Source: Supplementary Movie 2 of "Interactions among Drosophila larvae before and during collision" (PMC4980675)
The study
The authors film Drosophila larvae crawling on agar, alone and in groups, and ask whether and how larvae respond to other larvae before, during and after contact. They use FIM2c, a two-colour imaging method based on frustrated total internal reflection, with an infrared channel for all animals and a second channel for GFP-expressing ones.

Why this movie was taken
It is part of the description of the imaging method and shows the infrared channel alone. A single wild-type (w1118) third-instar larva is on the agar surface, with no fluorescent marker. Infrared light is totally reflected inside the acrylic glass and agar, but enters the semi-translucent animal where it touches the agar; the scattered light is recorded by a monochrome camera. Grey level is therefore scattered infrared light, on a dark background. One panel, labelled "IR-light". Recorded at 20 frames per second, about 380 pixels per larval length; no clock or scale bar. The file appears to repeat some frames, so its frame spacing may differ from the recording rate.

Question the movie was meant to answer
What can be seen of an unlabelled larva's body and its movement in the infrared channel?

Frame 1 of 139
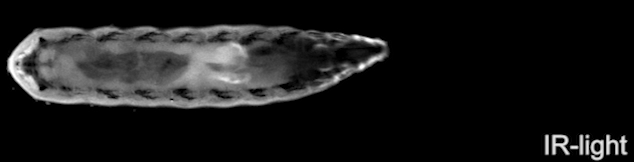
This is a whole crawling machine: a soft, fluid-filled third-instar larva whose segmented body-wall muscles work against pressurised haemolymph and cuticle. In *Drosophila* larvae generally, motor circuits in the ventral nerve cord drive forward crawling as a wave of contraction from tail to head. The tail and gut move forward early in each stride, while denticle belts and mouth hooks provide grip. The movie asks how much of this can be read without a label, from infrared light entering where the animal touches the agar and scattering in its tissues.

The larva is now straight and extended, its narrow end probably the head and its blunt end the tail, which its movement should confirm. Paired dark patches repeat along both flanks, revealing the segmental plan; they may be weakly scattering gaps between fat body and body wall, though muscle or tracheae could contribute. The large dark central region in the rear half is probably gut with its contents, surrounded by strongly scattering tissue, perhaps fat body. The anterior interior scatters little except along its margins, consistent with less fat there or weaker contact. No segment is obviously bunched up, but a single frame cannot tell a pause from a phase of the stride.

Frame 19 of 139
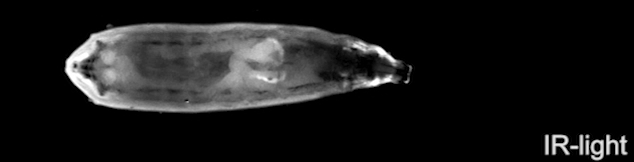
The larva is mid-stride in forward crawling, which confirms the narrow leading end as the head. Its tail advances about 15% of a body length, slowly at first and then faster, while the head gains less than half as much, so the body shortens by about a tenth and its rear half widens. That fits a constant-volume hydrostat, with posterior muscles contracting around trapped haemolymph.

The flank patches fade, first posteriorly and then further forward, and the scalloped outline smooths. This suggests the wave is moving headward, and that the patches are spaces or folds closed by contraction rather than fixed tracheae, although changing agar contact could contribute.

The gut's rear end keeps pace with the tail and its front advances about 11% of a body length, yet the flank patches beside that front shift only about 3%. Viscera are therefore sliding forward inside a body wall that has barely begun to move there.

The head tip briefly protrudes, withdraws to a blunt end, then re-extends with a dark tip, probably mouth hooks reaching for new grip.

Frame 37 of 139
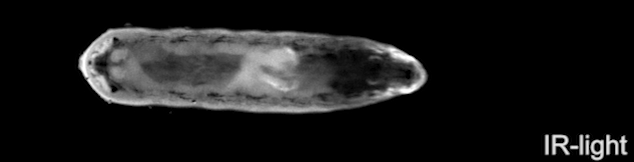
The contraction wave has left the tail and is travelling headward along the body wall. The widest part shifts from behind the middle to in front of it, while the rear half narrows and its scalloped outline and fine dark flank streaks return. That fits posterior segments relaxing behind the wave, and supports the streaks being reversible folds or gaps.

Blurred dark bands pass forward along both mid-body flanks. Meanwhile the bright tissue pinches to a narrow waist and its bright margins dim, then it broadens and sharpens again. Contracting segments are probably squeezing the viscera and lifting from the agar before being set down, though lost contact alone could dim them.

The tail creeps only about 4% of a body length, so its main step is over. The head tip holds still at first, more consistent with planted mouth hooks than the reaching I suggested earlier; then its dark tip disappears into a rounded front, which advances fastest at the end, probably pushed by haemolymph.

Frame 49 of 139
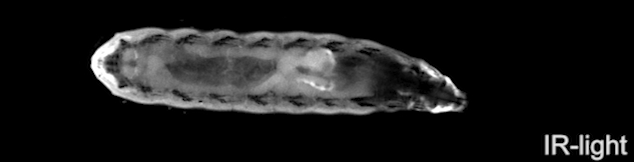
The larva completes the stride by extending its head, now swung to one side. The tip advances about a tenth of a body length, quickly then slowing, while the tail creeps about a third as far and the body lengthens by some 8%. Bright tissue and gut front slide forward with the head, by 9–10% of a body length, although the flank gaps at mid-body shift only about 1%, so viscera and haemolymph are probably moving into the relaxing front.

The swing is asymmetric: the inner side of the thorax becomes wrinkled and strongly scattering, suggesting shortening muscles and folded cuticle pressed on the agar. One such bend could be ordinary steering or exploratory head casting.

Behind the bend, flank gaps and scallops return on both sides, supporting their closure by contraction. The rounded front narrows to a point, exposing fine dark lines, probably the mouth hooks and pharyngeal skeleton.

At the end the tip draws back slightly and the thorax crumples while the tail keeps creeping, perhaps the hooks pulling as another stride begins.

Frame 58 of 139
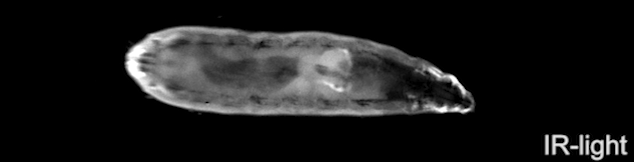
The larva has begun a second stride while its head is still turned. The tail barely moves at first, then advances about 9% of a body length, while the head gains only about 2% net. Nearly all the shortening lies behind mid-body: the two rearmost clear flank gaps close to about half their spacing and the rear part of the trunk compresses by about a fifth, while gaps at mid-body stay within 1% of where they were. Contraction is still confined to the posterior segments.

The gut front slides forward about 6% past that nearly stationary wall, fitting the visceral "piston" known from other crawling studies. Flank gaps and scallops fade from the tail into mid-body, ahead of obvious shortening. This refines my earlier reading: displaced viscera and haemolymph probably help fill the gaps.

At the tail, paired pale ovals, possibly anal pads, blur as dark marks become lengthwise streaks, suggesting folding cuticle lifted from the agar.

The head tip first withdraws and rounds, then re-extends as the tail moves. That slip weakens my suggestion of pulling hooks; they are probably being released and repositioned.

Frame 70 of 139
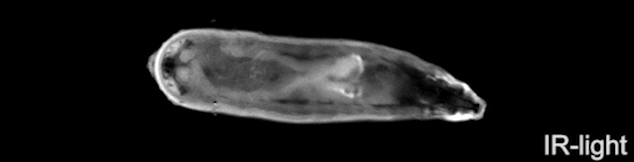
The second stride's posterior contraction is finishing and the wave is moving into mid-body. The tail advances about 6% of a body length, mostly early, and then creeps. The mid-body wall, almost motionless until now, starts to travel: its flank gaps move forward by at least 3%, about as far as the head. The zone of shortening has therefore left the rear and reached the middle of the trunk.

The tail turns from a pointed cone into a rounded end as a bright arc forms across it, leaving a small nub behind. Probably the terminal segments are tucking in and settling back onto the agar to anchor. The pale ovals sharpen as this happens, which fits renewed contact. Bright patches now flank the dark, puckered centre and could equally be the anal pads, so my earlier identification of the ovals is less certain.

By the end, the bright tissue ahead of the gut pinches to a waist between broad dark flank bands and the gut's front slips back about 3%, repeating the first stride's pinch and supporting a stereotyped, wave-linked squeeze of the viscera.

The still-turned head exposes a dark forked tip, probably mouth hooks, and pauses. It then rounds and edges forward, again resembling a hold followed by hydraulic extension.

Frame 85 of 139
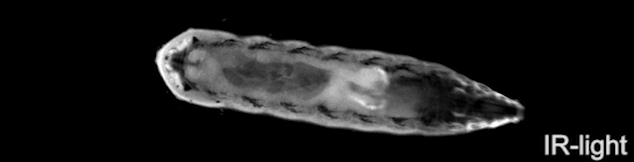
The larva is completing its second stride: the wave leaves mid-body, and the front extends along the new heading. The head tip gains about a tenth of a body length, creeping at first, then making roughly three-quarters of that advance in the final third. The tail moves only about 2% and the body lengthens by some 9%. Relaxing front segments are probably being inflated by haemolymph displaced from behind while the rear stays anchored.

The visceral waist opens early. First the gut's front and then the bright tissue's front slip back by 1–2% of a body length, before both travel forward with the head. That fits local squeezing and release, not steady transport. Flank gaps and scallops return from mid-body forward, sharpest last, again marking relaxation behind the wave.

The tail unfolds from its tucked, rounded end into a cone, suggesting its terminal segments are being drawn out.

The head bend largely straightens as the trunk aligns with it and the thorax wrinkles on both sides, favouring steering over an exploratory cast. The rounded front again narrows to a point as it extends.

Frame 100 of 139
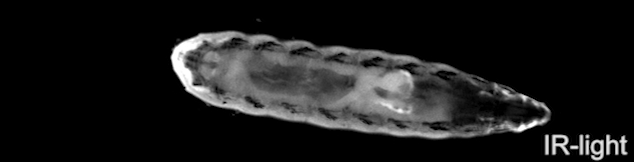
The larva is between strides: the second extension finishes, the front pauses, and the tail begins preparing for a third step. The head tip advances quickly about 3% of a body length, exposing a dark squared end that is probably the mouth hooks. It then holds, slipping back very slightly while it rounds and its front brightens, before jumping forward about 4% and narrowing again. This repeats the hold-then-extension seen before, and suggests the hooks are reset before pressure pushes the front out.

The viscera slide forward early, then slow while the head holds, but the tail creeps steadily (about 4%), slightly shortening the body mid-interval.

The terminal rim brightens strongly and dark folds beside it flatten, while the paired ovals keep their distance from the tail end. Pressed or folding cuticle is likely, perhaps from early terminal contraction. Yet flank gaps and scallops remain sharp along the trunk, so a third wave has not visibly spread forward.

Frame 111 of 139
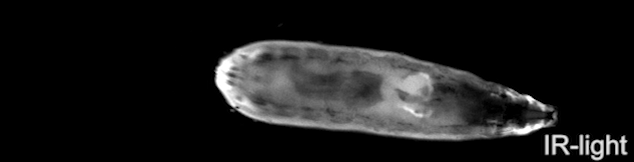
The larva launches its third stride, so the terminal brightening noted earlier probably belonged to its preparation. The tail creeps, then accelerates, advancing about 12% of a body length, while the head gains under 2%, nearly all at the start; the body shortens by about a tenth.

Shortening is concentrated in the segments just ahead of the tail: the spacing between the two rearmost clear flank gaps falls by about 40%. The paired ovals travel nearly as far as the tail end, so the very tip is carried forward almost as one piece while the segments ahead of it telescope. The dark folds there become lengthwise furrows and the ovals fade, perhaps as cuticle puckers and lifts, though fast motion also blurs them.

Early in the step the gut moves more than twice as far as the body wall a little behind its front, again fitting a visceral piston. Flank gaps vanish from the tail forward and scallops smooth along most of the trunk, outrunning visible shortening, as expected if displaced viscera and haemolymph fill them.

The head exposes its dark forked tip and holds almost still during the tail's rush. Unlike the second stride, when it re-extended alongside the tail, this is consistent with mouth hooks anchoring the front.

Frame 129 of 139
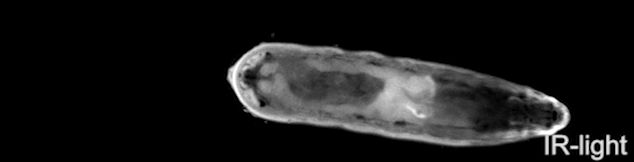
The third contraction wave passes from the tail through mid-body and heads into the front. Paired dark flank bands sweep forward and pinch the bright tissue to a waist, which reopens once they pass. This third repetition strengthens the case for a stereotyped squeeze. The gut's front edge slips back about 6% of a body length as the waist forms, then regains about half of that, so viscera are compressed locally rather than simply pushed forward. Behind the wave, scallops and fine flank streaks return as segments relax.

The tail's fast step ends early. Its furrowed end tucks into a puckered centre, then a smooth bright arc with a small nub behind, probably cuticle folding and regripping the agar. The paired ovals sharpen and straddle a dark midline slit, which makes anal pads beside the anus more likely again.

The head holds its forked tip still, then rounds and advances about 4% of a body length. The tail gains about the same, leaving body length almost unchanged: front extension, probably hydraulic, now offsets shortening behind it.

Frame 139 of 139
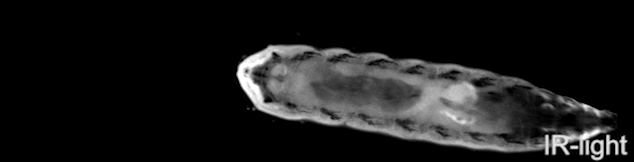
The larva completes its third stride by driving the front forward from an almost stationary rear. The head tip starts slowly, surges, then decelerates, gaining about 13% of a body length while the tail creeps about 3%, so the body lengthens by roughly a tenth. The blunt front draws out to a dark point, probably mouth hooks, with a beaded thoracic margin as its cuticle unfolds. Relaxing anterior segments are probably being inflated by haemolymph.

The bright tissue slides forward nearly with the head, and the gut's front outruns its rear, stretching it. Flank gaps beside this tissue darken and sharpen almost in place, supporting spaces or folds tied to body-wall segments that reopen as muscles relax and viscera move on.

The tail becomes conical and its rim brightens without clear shortening, as it also did during front extension before the second and third tail steps. The brightening therefore belongs to a repeated phase of the stride, and pressed terminal cuticle explains it better than contraction alone. In other work, larvae plant paired processes behind the terminal segment as an anchor before forward waves (PMC11265794); this may be the same preparation. No fourth tail step is visible.

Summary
The larva behaves as a soft hydrostat: segmental muscles shorten the body locally, and the enclosed haemolymph and viscera shift in response. Over the movie it makes three forward strides, advancing about 0.6 body lengths in total and ending at nearly its starting length. Every third frame of the file is an exact repeat; if the 93 distinct frames are consecutive recordings at 20 per second, the movie lasts about 4.6 s and tail steps are 1.4–1.7 s apart, slower than the roughly 1.1 s stride reported for third-instar larvae (PMC9199175). In each stride the tail and gut advance first (by about frames 1–19, 49–70 and 100–111), while the head gains much less. The wave then passes through mid-body, pinching the visceral tissue (around frames 25–30, 70–73 and 121–124). Finally the front extends from a slowly creeping rear (by about frames 49, 91–100 and 139). Flank gaps fade ahead of and during contraction and return behind it. During the first extension the head swings to one side; the trunk then aligns with it by frame 85, which favours steering over an exploratory cast. Muscle activity, pressure and grip are inferred from shape and movement, not measured.

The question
The movie answers this clearly for body form and movement, and partly for anatomy. Without a label, the infrared channel shows the whole outline, segmental scallops and flank gaps, a dark probable gut, strongly scattering visceral tissue, and distinct head and tail ends (frames 1, 49 and 139). It resolves tail-first advance (1–19, 100–111), headward waves (19–37, 58–70, 111–129), front extension (37–49, 129–139) and turning (37–85). Gut, fat body, mouth hooks and anal pads remain probable identifications. Grey level mixes tissue scattering with agar contact, so neither can be read alone. One larva and three strides cannot show variation between animals.

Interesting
First, the flank gaps fade from the tail forward, sometimes before obvious shortening (frames 49–58, 100–111), and return as segments relax. They may be spaces filled by displaced viscera or haemolymph. The cycle is certain, the cause only moderately so; imaging labelled muscle, fat body and tracheae alongside infrared would test it.

Second, the gut outruns the neighbouring body wall early in each stride (about 11% of a body length against 3% in frames 1–19), then the tissue ahead of it pinches to a waist, and the gut's front slips back (67–73, 118–123). This could combine the visceral piston known from other work with local squeezing. I am confident of the motion, less of the forces; tracking labelled gut and cuticle with muscle calcium imaging would help.

Third, the ends show their own repeated cycle. The head tip advances in two instalments: a surge late in the wave (34–48, 79–91, 129–139), then, after a slip or pause (6–12, 48–52, 91–97), a smaller gain with or just before the tail step, followed by a hold. Meanwhile the tail rim brightens before the observed second and third tail steps and again at the end. Mouth hooks and terminal cuticle may alternate as anchors. The timing is clear, but confidence in gripping is low to moderate; side-view imaging with traction-force measurement, or impaired hooks, could test it.

